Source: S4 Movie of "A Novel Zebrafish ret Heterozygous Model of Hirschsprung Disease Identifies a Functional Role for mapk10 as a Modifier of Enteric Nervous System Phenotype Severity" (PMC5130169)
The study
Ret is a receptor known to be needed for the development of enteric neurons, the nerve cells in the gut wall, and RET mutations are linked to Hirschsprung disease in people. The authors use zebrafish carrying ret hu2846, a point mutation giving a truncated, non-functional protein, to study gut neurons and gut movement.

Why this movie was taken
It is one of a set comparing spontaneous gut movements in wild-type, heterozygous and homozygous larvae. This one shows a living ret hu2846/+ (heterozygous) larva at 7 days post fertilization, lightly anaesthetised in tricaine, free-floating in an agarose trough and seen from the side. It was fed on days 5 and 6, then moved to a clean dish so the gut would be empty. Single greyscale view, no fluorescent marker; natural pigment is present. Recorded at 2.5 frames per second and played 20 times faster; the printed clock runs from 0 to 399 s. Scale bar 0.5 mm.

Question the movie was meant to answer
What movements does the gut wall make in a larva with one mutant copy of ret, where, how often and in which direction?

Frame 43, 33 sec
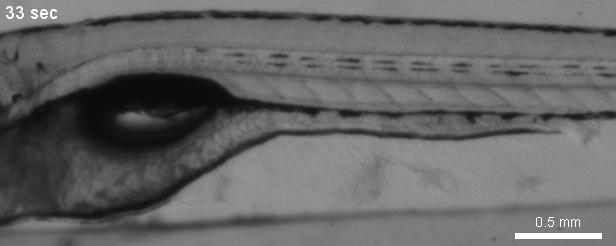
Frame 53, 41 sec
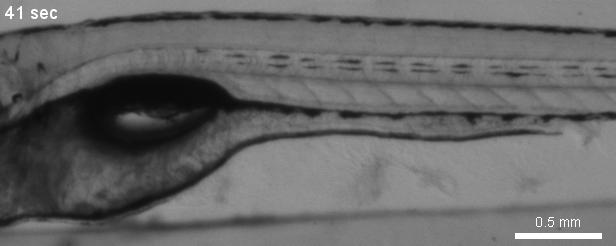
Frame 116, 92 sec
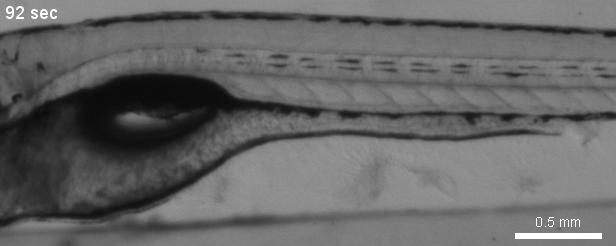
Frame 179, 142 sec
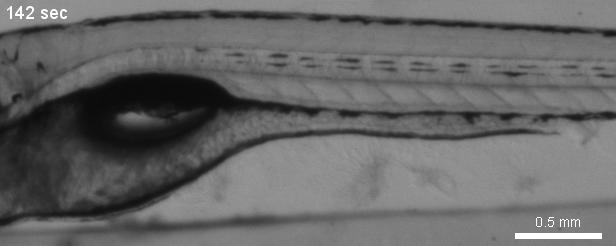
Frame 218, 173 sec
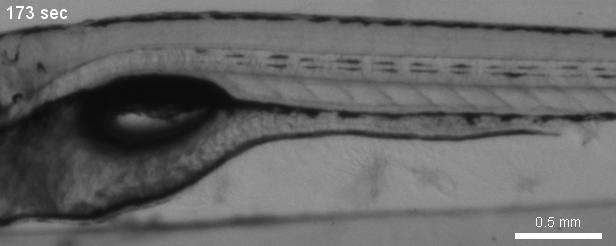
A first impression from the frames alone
Headward and tailward rhythms in neighbouring segments appear to run without phase locking. Headward waves recur about every 16.8 s and tailward shifts about every 40 s, a ratio near 2.4. Comparing the noted times, tailward shifts coincide with a junction crossing near 34 and 118 s, follow one by about 6 s near 157 s, by about 12 s near 197 s and by about 2 s near 360 s, so they fall at many phases of the headward cycle. The two origins also differ, at about 0.2–0.4 mm and 0.5–0.7 mm behind the junction. Established: waves in both directions have been described as spreading from the mid-intestine. Inference: this larva may have two separate pacemaking zones rather than one source emitting both ways, or the slow rhythm may have a different drive such as enteric motor circuits. With only ten tailward events, weak coupling cannot be excluded.

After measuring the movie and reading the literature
Two gut rhythms tick without tight locking
In one zebrafish larva the front gut ripples headward about every 17 seconds and the next stretch squeezes tailward about every 40 seconds, with no tight timing between them across nine tailward squeezes, but the two kinds of wave begin next to each other and loose coupling cannot be ruled out.

The tests that would show what drives each rhythm, such as calcium imaging or blocking nerves or pacemaker cells, cannot be run on this movie. The reader's claim of separate origins was not confirmed. What holds is the lack of tight timing.

The larva drifts mostly in the first 40 s, so I registered each frame on the trunk and straightened the gut. Headward waves recur about every 17 s in the bulb and anterior intestine. Tailward events recur every 40.5 s with 6% variation.

At x=270-290 the nine tailward events fall across the headward cycle (R1=0.14, p=0.6). Locking with 0.15-cycle jitter would have been seen with power 0.99, and a synthetic locked series was detected. Without band-pass filtering, 7 of 9 events can be used and agree (p=0.79), though with less power. None of nine tailward intervals lies within 0.15 of a whole number of headward cycles, which speaks against headward waves triggering tailward ones.

Some results point the other way. Weighting by headward strength gives p=0.03-0.04 in three of five windows, fading to 0.07-0.40 with a narrower filter. One early shift test gave p=0.04. Weak coupling is therefore not excluded.

The two zones adjoin. Headward waves are coherent back to about x=347, and tailward events begin at about x=340-360. Two of nine events look V-shaped by eye, but a test over all nine finds no consistent headward arm (p=0.13 and 0.22). Neither one shared source nor two sources is shown.

The single wild-type movie has tailward events every 38 s and no tight locking, with one of twelve weighted tests at p=0.03 and less power at 0.2-cycle jitter. The layout is thus not special to the heterozygote. The single homozygous movie has headward waves but about three tailward events, so phase cannot be tested.

Fig 3A of the paper maps this very movie, with tailward waves starting at the bulb/intestine junction. S1 and S2 Figs show neurons, not movement. I found no phase relation in the text passages read. A review reports, after Holmberg 2003, that both wave types spread from mid intestine. The Holmberg papers could not be read.

I conclude that two known rhythms of different period meet at a known border, with at most weak coupling (about 0.75). The phase measurement, from one heterozygote and more weakly one wild type, is all that is left as new.

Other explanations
1) One border region emits both, some headward cycles triggering a tailward wave. FOR: abutting origins, 2 of 9 V-shaped events by eye, weak phase preference in some windows. AGAINST: 0 of 9 intervals near a whole number of cycles, and the V-arm test over nine events is not significant. About 0.12 as a trigger; a shared region with loose coupling remains possible.
2) High-order locking (5:2, 12:5). R2=0.17, p=0.75 gives no support for 5:2; the fifth harmonic at p=0.05 in one of four windows is treated as chance. Nine events cannot exclude it. About 0.1.
3) Drift or band-pass artefact. Drift removed; both rhythms visible unfiltered; the unfiltered phase test agrees, 7 of 9 events. Phase is poorly defined near 118 and 240 s, and headward waves are weak near 360 s. About 0.03.

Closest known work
Nearest: PMC5130169 (source, opened): same movie, both rhythms and directions mapped; no phase analysis found.
PMC7859111 (review, opened): citing Holmberg 2003, retrograde and anterograde contractions spread in both directions from mid intestine; no phase test.
PMC11611181 (opened): 7 dpf regional kymographs, mostly retrograde anterior and only anterograde mid intestine; regions analysed separately.
PMC8821699 (opened): ascending and descending calcium waves from the oral side of a bolus, and a cycle of about 1 per minute; bolus present, no two-rhythm phase test.
PMC6357389 (opened): bulb/intestine transition as a direction-change region.
Left as new: only the phase measurement, nine events in one heterozygote and a weaker test in one WT. Holmberg 2003 and 2007, the likely closest sources, were not available and not read.

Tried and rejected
Separate origins 0.1-0.5 mm apart: not confirmed, zones abut. V-shaped events as proof of a shared source: 2 of 9 by eye, not significant over nine. Circular-shift null: little information for near-periodic series; its 8-event p=0.04 is reported but replaced by random-interval nulls and a positive control. A synchronous bright band across the front gut just before tailward events may be residual body motion; not interpreted, and counts as a possible sign of coupling. Automatic onset limits failed for 3 of 9 events, so onset position rests on kymographs read by eye. One WT weighted test of p=0.03 (first six events, one window) is one of 12.

